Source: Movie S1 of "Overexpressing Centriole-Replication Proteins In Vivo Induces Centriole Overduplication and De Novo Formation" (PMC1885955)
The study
The authors express GFP fusions of three proteins needed for centriole replication in Drosophila (DSas-6, DSas-4 and Sak) above their normal levels, and ask what this does to centriole number and behaviour in embryos, larval brain, testes and eggs.

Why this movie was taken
It is part of the live analysis of early syncytial embryos, where many nuclei share one cytoplasm and divide in near synchrony. The embryo expresses GFP-DSas-6 from the ubiquitin promoter, which drives moderate expression in all tissues. GFP-DSas-6 (white on black) marks centrioles; nuclei and microtubules are not labelled. A closely apposed centriole pair can appear as a single dot. Single panel, spinning-disc confocal. The movie starts in telophase, as centrioles are separating, and continues into the following interphase. Arrows in the first frame mark two places the authors chose to follow. The printed clock runs from 78.7 s to 613.5 s over 164 frames, about 3.3 s apart on average. No scale bar is visible in the frames shown.

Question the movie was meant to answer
How do the centrioles behave, in number, position and relative size, over this part of the nuclear cycle when GFP-DSas-6 is overexpressed?

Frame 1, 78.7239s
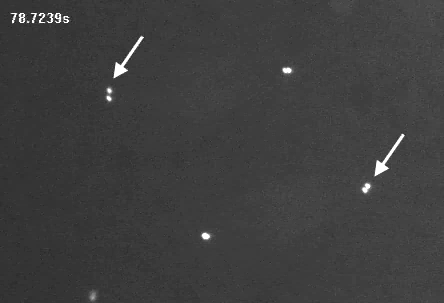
The early fly embryo is a syncytium, its nuclei sharing one cytoplasm and cycling rapidly between S phase and mitosis. Each spindle pole normally carries a centrosome built around a mother and daughter centriole. Late in mitosis the two disengage, and each organises its own centrosome, which migrates around the nucleus to form one pole of the next spindle. Each centriole also normally templates just one daughter per cycle, in the following S phase. DSas-6 helps build the cartwheel on which a new centriole forms, so the experiment asks whether excess GFP-DSas-6 loosens this one-daughter limit or disturbs centriole separation or size.

The centrioles are now disengaging in telophase, and neighbouring poles are at slightly different stages. At the left arrowed pole two centrioles are clearly apart; at the right arrowed pole and the upper unmarked one they are resolved but still touching. The lower pole shows one slightly elongated spot, probably a pair not yet resolved or stacked in depth. A faint spot at the edge is probably out of focus. So far each well-resolved pole has two GFP-DSas-6 spots, the normal number, with no extra centriole visible. Nuclei and spindles are unlabelled, so I cannot tell which poles belong to the same spindle.

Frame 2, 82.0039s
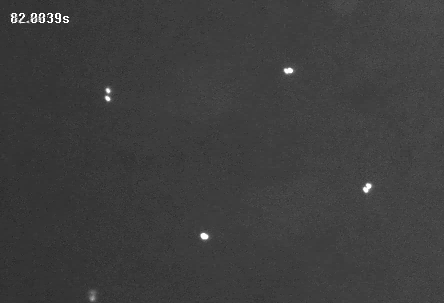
The spindles are probably still elongating, which pushes sister poles apart while the two centrioles at each pole stay close together. In 3.3 s the left and upper poles each shift slightly outward, away from one another, and so do the lower and right poles, while the faint edge spot stays put, which argues against simple drift of the embryo. This pairing, at similar pole-to-pole distances, suggests two spindles and tentatively answers my earlier uncertainty, though one small step needs confirming. In fly embryos generally, kinesin-5 slides overlapping interpolar microtubules apart to drive such elongation, but microtubules are unlabelled here.

Within each pole, centriole spacing has not measurably changed: the left pair stays apart, the upper and right pairs still touch, and the lower pole remains one elongated spot. The faint edge spot now hints at two centrioles, probably through a focus change. I see no additional GFP-DSas-6 spots.

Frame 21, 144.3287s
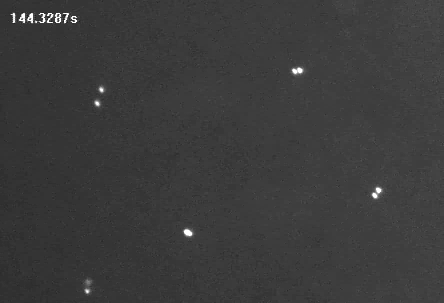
The embryo finishes pushing its sister poles apart while the two centrioles within each pole move away from each other. The left-upper distance grows by roughly a tenth and the lower-right distance slightly more, but both gains slow markedly near the end. Midway between each of these pole pairs, a faint haze of GFP, probably soluble GFP-DSas-6 held in the spindle midzone, fades over the same interval. The sustained divergence and the haze both support the two-spindle pairing suggested earlier and fit late telophase elongation running out.

Centriole separation continues meanwhile. The left pair nearly doubles its spacing, the right and upper pairs loosen from touching to just apart, and the edge pole now clearly contains two centrioles. The lower pole lengthens slightly but is still unresolved. The left pair's lead persists, although separation in depth would be hidden here. In fly embryos generally, each disengaged centriole's astral microtubules and motors help move it along the nuclear envelope, probably the process beginning here.

Every resolved pole still has two GFP-DSas-6 spots. The uneven brightness at the edge pole could be focus, so I would not read it as a size difference.

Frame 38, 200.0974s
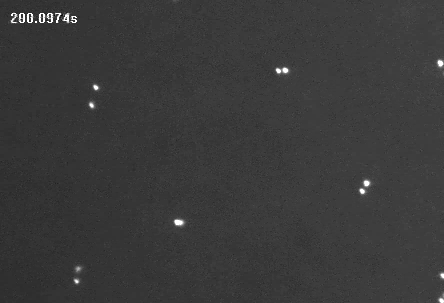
The embryo is probably leaving mitosis, with spindle elongation over and centrosome separation continuing. The left-upper pole distance shrinks by about 5%, while the lower-right one rises slightly until about 170 s, then eases back. In fly embryos generally, interpolar microtubules disassemble at this stage, so the poles may simply relax or be carried by cytoplasmic flow. All poles also drift leftward together, mostly after 160 s, which explains the extra centrioles entering at the right edge: they are neighbours, not new copies.

Within poles, sister centrioles keep parting independently of that drift. The left pair pauses until about 170 s, then widens to roughly a quarter more than before; the right and upper pairs gain about a third, and the edge pair widens too. The lower pole stays unresolved.

Each resolved pole within the field keeps two GFP-DSas-6 spots. At the right pole, one centriole now looks consistently larger, possibly carrying more DSas-6, though a focus difference could do the same.

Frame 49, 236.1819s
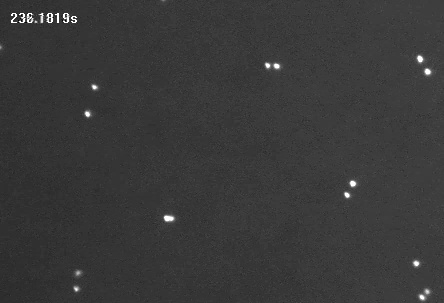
The embryo is probably entering interphase, with disengaged centrioles spreading apart at every pole. The left pair widens by about half, mostly before 213 s, then slows; the right pair gains almost as large a share, and the upper and lower-left edge pairs roughly 30%. The lower pole becomes two-lobed, supporting an unresolved pair there. The left pair's lead argues for a local force at each pole, probably astral microtubules pulled by dynein at the nuclear envelope.

The shared cytoplasm also moves, and I would correct "drift together": centrioles on the right travel far while the left ones barely shift. This graded movement brings poles closer within both presumed spindles by about 3%, suggesting flow or cortical contraction rather than simple stage drift.

It has also carried in two neighbours along the right edge. The upper one is an ordinary pair, already as far apart as the right pair. At the lower one a single spot lies apart from a close doublet; these three could be an extra centriole or two poles, one unresolved. Every other fully visible pole still has two centrioles, and the right pole keeps its unequal GFP-DSas-6 spots.

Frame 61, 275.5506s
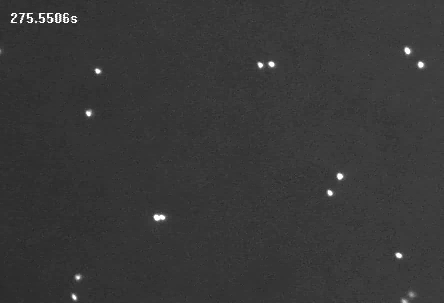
The embryo keeps driving sister centrosomes apart, probably now in interphase, and every pair follows the same course at its own pace. The left pair gains nearly 60%, so the slowing I noted there was temporary; the right pair gains almost half, the others about a quarter. The lower pole is now two touching centrioles, confirming a late-resolving pair. At the left pole one centriole does most of the travelling while its sister stays nearly still, perhaps because pulling on their asters is unequal or the nucleus is turning. Meanwhile the presumed spindle poles close by another 3–5%, so pair separation is not due to local cytoplasm stretching.

I see no new GFP-DSas-6 spots, and any daughters budding tightly against their mothers would not resolve. At the three-spot neighbour, the doublet widens while the single centriole moves farther off, which still fits either two poles or an extra centriole. The right pole's size inequality persists, but the edge pole's dimmer centriole fades and recovers, favouring focus there.

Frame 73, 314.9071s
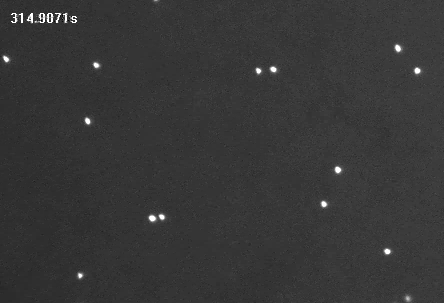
The embryo continues moving its sister centrosomes apart, probably toward opposite sides of each newly forming nucleus. The right pair nearly doubles its spacing at a fairly steady pace that eases only near the end, and has gained more distance than the left pair, which widens by about a third. The left centrioles now both move outward, so the one-sided travel noted earlier was temporary. The upper and lower pairs also widen but stay close together, possibly because part of their separation lies in depth. The presumed spindle-pole distances now hold within about 1%, so the earlier closing has essentially stopped while separation continues, which again points to forces acting within each pair.

At the lower pole, now clearly resolved, one centriole looks larger than its sister, as at the right pole. That could reflect centriole age, extra GFP-DSas-6 or focus. The resolved pairs still contain two spots each. Centrioles appearing or disappearing at the field edges have moved across them, leaving the three-spot neighbour unresolved.

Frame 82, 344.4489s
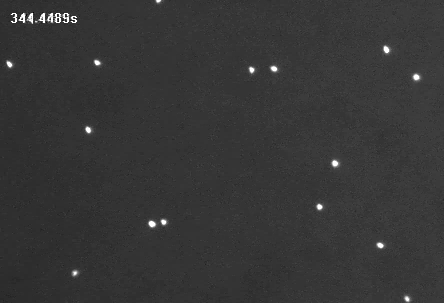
The embryo keeps spreading its sister centrosomes apart, and the laggards are beginning to catch up. The upper pair widens by about half at a steady pace and the pair that came in at the right edge (the edge pair from here on) by nearly 40%, against roughly 20–25% for the left, right and lower pairs. The left and edge pairs gain the most distance and the lower pair very little, so poles sharing one cytoplasm continue to differ. Between the left centrioles, soluble GFP-DSas-6 is now faintly excluded from a round area, probably the re-formed nucleus. None shows yet beside the upper or lower pair, so the leaders' nuclei may be further ahead or just nearer the focal plane. In the upper pair, one centriole does nearly all the travelling, toward the left pole. The presumed spindle poles also close again by about 2%, so the earlier closing had paused rather than stopped.

Every resolved pair still has two GFP-DSas-6 spots. The right and lower pairs keep one larger centriole as they move, which makes passing focus flicker less likely but leaves a steady depth difference possible. At the lower right, the single centriole and one member of the former doublet flank another GFP-excluding area and separate in step with the left pair, so they are probably sisters. The doublet's other member, now out of the field, could be an extra centriole or belong to another pole.

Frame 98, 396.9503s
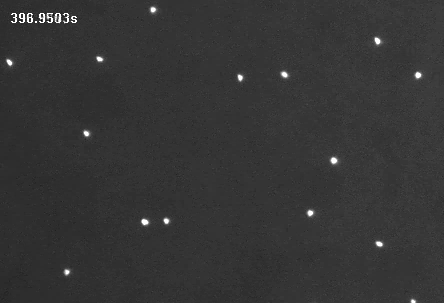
The embryo brings its lagging centrosomes closer to the leaders, while the leaders ease off. The upper pair doubles its spacing, fastest at about 371–387 s, and the lower pair widens by about 80% at a fairly even pace. The left pair gains only about 13%, nearly all before 371 s, and the right and edge pairs gain a quarter to 30% before levelling off near the end. GFP-excluding areas, probably nuclei, now lie between the left, right and edge centrioles but not yet visibly between the upper or lower ones. This fits leading centrosomes approaching opposite sides of their nuclei, where an envelope-based pull would have less distance left to move them, though earlier pauses proved temporary. The upper pair's spurt could be a stronger pull or movement turning into the imaging plane. Both its centrioles now move outward, so the one-sided travel I noted was temporary.

Each resolved pair still has two GFP-DSas-6 spots, and the right and lower pairs keep one larger member. Any new daughters forming against them would be hidden at this resolution. The single centriole emerging at the top edge simply moved in from outside the field.

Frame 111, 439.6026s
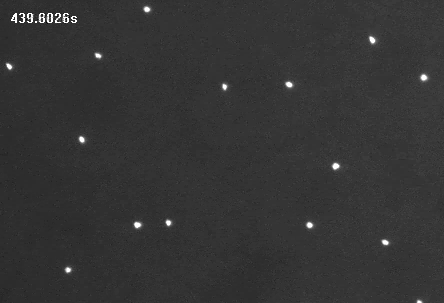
The embryo keeps moving its centrosomes around the nascent nuclei, with the laggards gaining fastest. The upper and lower pairs each widen by about 45% at a steady pace, and the upper pair now matches the right and edge pairs. The left pair holds still until about 410 s and then gains 13%, while the right and edge pairs gain roughly 10–20%. The leaders' levelling-off was therefore another pause, so they had not reached their limit as I suggested. A GFP-excluding area begins to show faintly between the upper centrioles, so a visible nucleus again comes with wider separation. Presumed pole-to-pole distances change by only about 2%, so the forces still act mainly within each pair, probably through dynein pulling asters along the nuclear envelope or the overlying cortex. The lower pair's short spacing may reflect late separation or hidden depth.

Each resolved pair keeps two GFP-DSas-6 spots. The upper pair, like the right and lower ones, now appears to have one larger member, with age, DSas-6 content or focus still possible reasons. Several spots are elongated in a similar direction, probably optically, so I would not call these new daughters.

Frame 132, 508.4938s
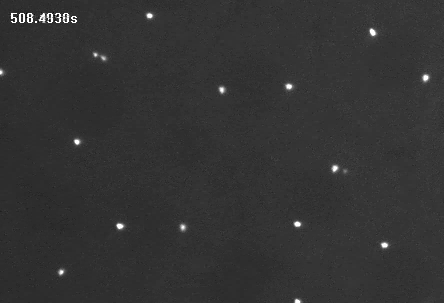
Two centrioles each now release a second GFP-DSas-6 spot, breaking the two-spots-per-pair pattern. The right pair's larger centriole lengthens from about 450 s, and by about 475 s a small, dim spot has come off it. From about 480 s one member of the left pair splits into two similar, dimmer spots. Daughters normally stay engaged until late mitosis, yet each well-resolved pair now flanks a GFP-excluding nucleus, so these are probably young daughters, or extra centrioles, coming loose during interphase under excess DSas-6. Shed DSas-6 particles remain possible, since no other centriole marker is shown, although moderate overexpression of Sas-6 alone did not form particles in fly eggs (PMC7328145). After its release the right parent is no larger than its partner, so hidden extra material probably explained much of its earlier lead.

Meanwhile the lower pair doubles its spacing, fastest at about 460–505 s, and nearly matches the upper and right pairs, so its short spacing was largely delay. The other pairs gain only about 3–10%, suggesting they are near their final separation. One lower-pair and one upper-pair centriole dim, probably with focus; the other resolved centrioles stay single.

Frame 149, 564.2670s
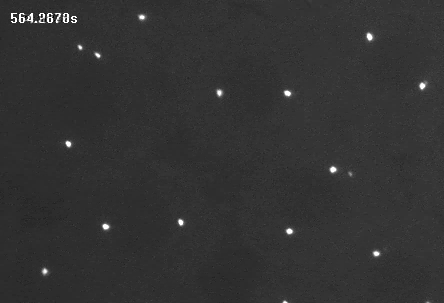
The two extra GFP-DSas-6 spots keep moving off and persist, so these are lasting separations rather than brief focus or shape changes. In the left pair, the two similar spots more than double their spacing, gaining fastest at the end. Each stays smaller than the unsplit partner, as expected if one composite signal was divided. In the right pair, the dim spot steadily moves about 70% farther from its parent and brightens by roughly a third, through growth or focus, yet stays far fainter than the parent, which still matches its partner. Such sustained movement favours early-disengaged centrioles pulled by their own microtubules, but shed DSas-6 particles could also be transported, and the right spot's dimness leaves that option more open.

An edge-pair centriole gains a faint shoulder in the last 10 s, possibly a third release but too brief to count. The other resolved centrioles stay single.

Centrosome positioning continues unevenly: the lower pair widens by about 20% and overtakes the upper pair, which barely changes; the right pair gains about 12%, so I was wrong that it was near its limit. The dimmed lower-pair centriole has recovered, supporting focus there.

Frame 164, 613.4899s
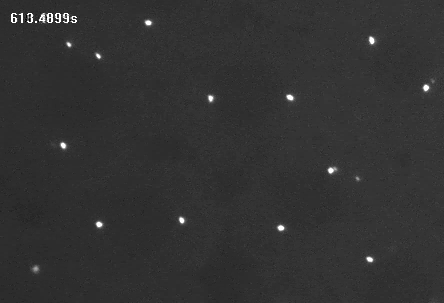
The embryo keeps shedding GFP-DSas-6 bodies from its centrioles during interphase, and one centriole now appears to shed a second. From about 597 s the right parent centriole lengthens again, and by the end it has a small bud while its first dim spot has moved over 50% farther off. Early disengagement of one normal daughter could explain the first spot but not both, so this suggests extra daughters, or DSas-6 particles breaking away.

The edge centriole's shoulder becomes a separate, dim spot at about twice the distance, confirming a third release. The left pair's split centrioles move over 60% farther apart, still similar in size. From about 575 s very faint spots also move steadily off the left pair's other centriole and off the single lower-right one, the latter doubling its distance, so these are probably a fourth and fifth release.

The upper and lower pairs show no extra spots, so the effect varies within one cytoplasm. Centrosome positioning is nearly finished: the upper pair widens by about 17% and the lower by 10%, mostly early, while the others barely change.

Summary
This fly embryo moves disengaged centrioles around nuclei that share one cytoplasm, preparing each pair to form the next spindle's poles. From 79 to about 170 s, presumed spindle poles move apart and then stop as telophase ends; a faint GFP haze midway between them supports the pairing. Within each pole, two centrioles separate on a local schedule: at 315 s the left pair is several times farther apart than the lower pair, yet by 613 s the laggards have nearly caught up. Each pair ends up flanking a dark, GFP-excluding nucleus, and nuclei come into view in roughly the same order as their pairs widen. Because pairs widen while pole-to-pole distances hold or shrink, the forces probably act within each pair, most likely dynein pulling astral microtubules at the nuclear envelope or actin-rich cortex (cortical dynein: PMC3069073), though none of these is labelled.

Through 440 s, well-resolved pairs keep two GFP-DSas-6 spots, although one pole entering at the lower right may already have three. Then extra spots come off: at the right pair by about 475 s, the left pair from about 480 s, and a right-edge neighbour from about 555 s. From about 575 s, very faint spots also leave the left pair's other centriole and a single lower-right one. By 613 s the right parent carries a second bud. The upper and lower pairs show no release.

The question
The movie answers partly. Number: well-resolved poles begin with the normal two spots (78.7–439.6 s), then some exceed two (508.5, 564.3 and 613.5 s). Position: sisters move far apart, and extra spots leave their parents and keep moving away. Size: the left pair's two products are similar and smaller than their partner, whereas the other releases are small and dim beside bright parents. The right parent starts larger than its partner and matches it after release.

Probably some centrioles carry daughters, perhaps more than one, that detach prematurely in interphase. In the continuation (Movie S2) both left products become doublets around the end of the next mitosis, so they behave as working centrioles. The right pair's small spots do not duplicate then but do so later, according to its caption. This makes shed DSas-6 particles unlikely for those spots; the faintest remain open. Without a normal-expression control here, the movie cannot show that overexpression is the cause.

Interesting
Release appears clustered in mid-interphase: none is seen for nearly 400 s, then about five centrioles release spots within roughly 100 s, and nuclei stop excluding GFP, a sign of mitotic entry, only about 140 s into the continuation. In normal embryos daughters grow in early S phase and stop growing in mid to late S phase (PMC5881511), so daughter size or a cell-cycle signal may permit detachment. I am fairly sure of the timing, not the cause. Imaging with a replication marker, and DSas-4 or another centriole marker, would test this.

The first centriole to release was the larger of its pair and lost that lead, so a large spot may mean hidden daughters. The left pair's members, by contrast, were nearly equal before both released something. With so few cases, this is a guess. Photoconverting older centriole protein would reveal whether age matters, and electron microscopy would show what the extra spots contain.

Pairs that start separating at different times approach broadly similar final spacings, with the left pair widest. Nuclear size may set the endpoint. I am fairly sure of the convergence in projection, though depth is hidden. Three-dimensional imaging with a nuclear-envelope marker, in embryos with altered nuclear size or reduced dynein, would test it.

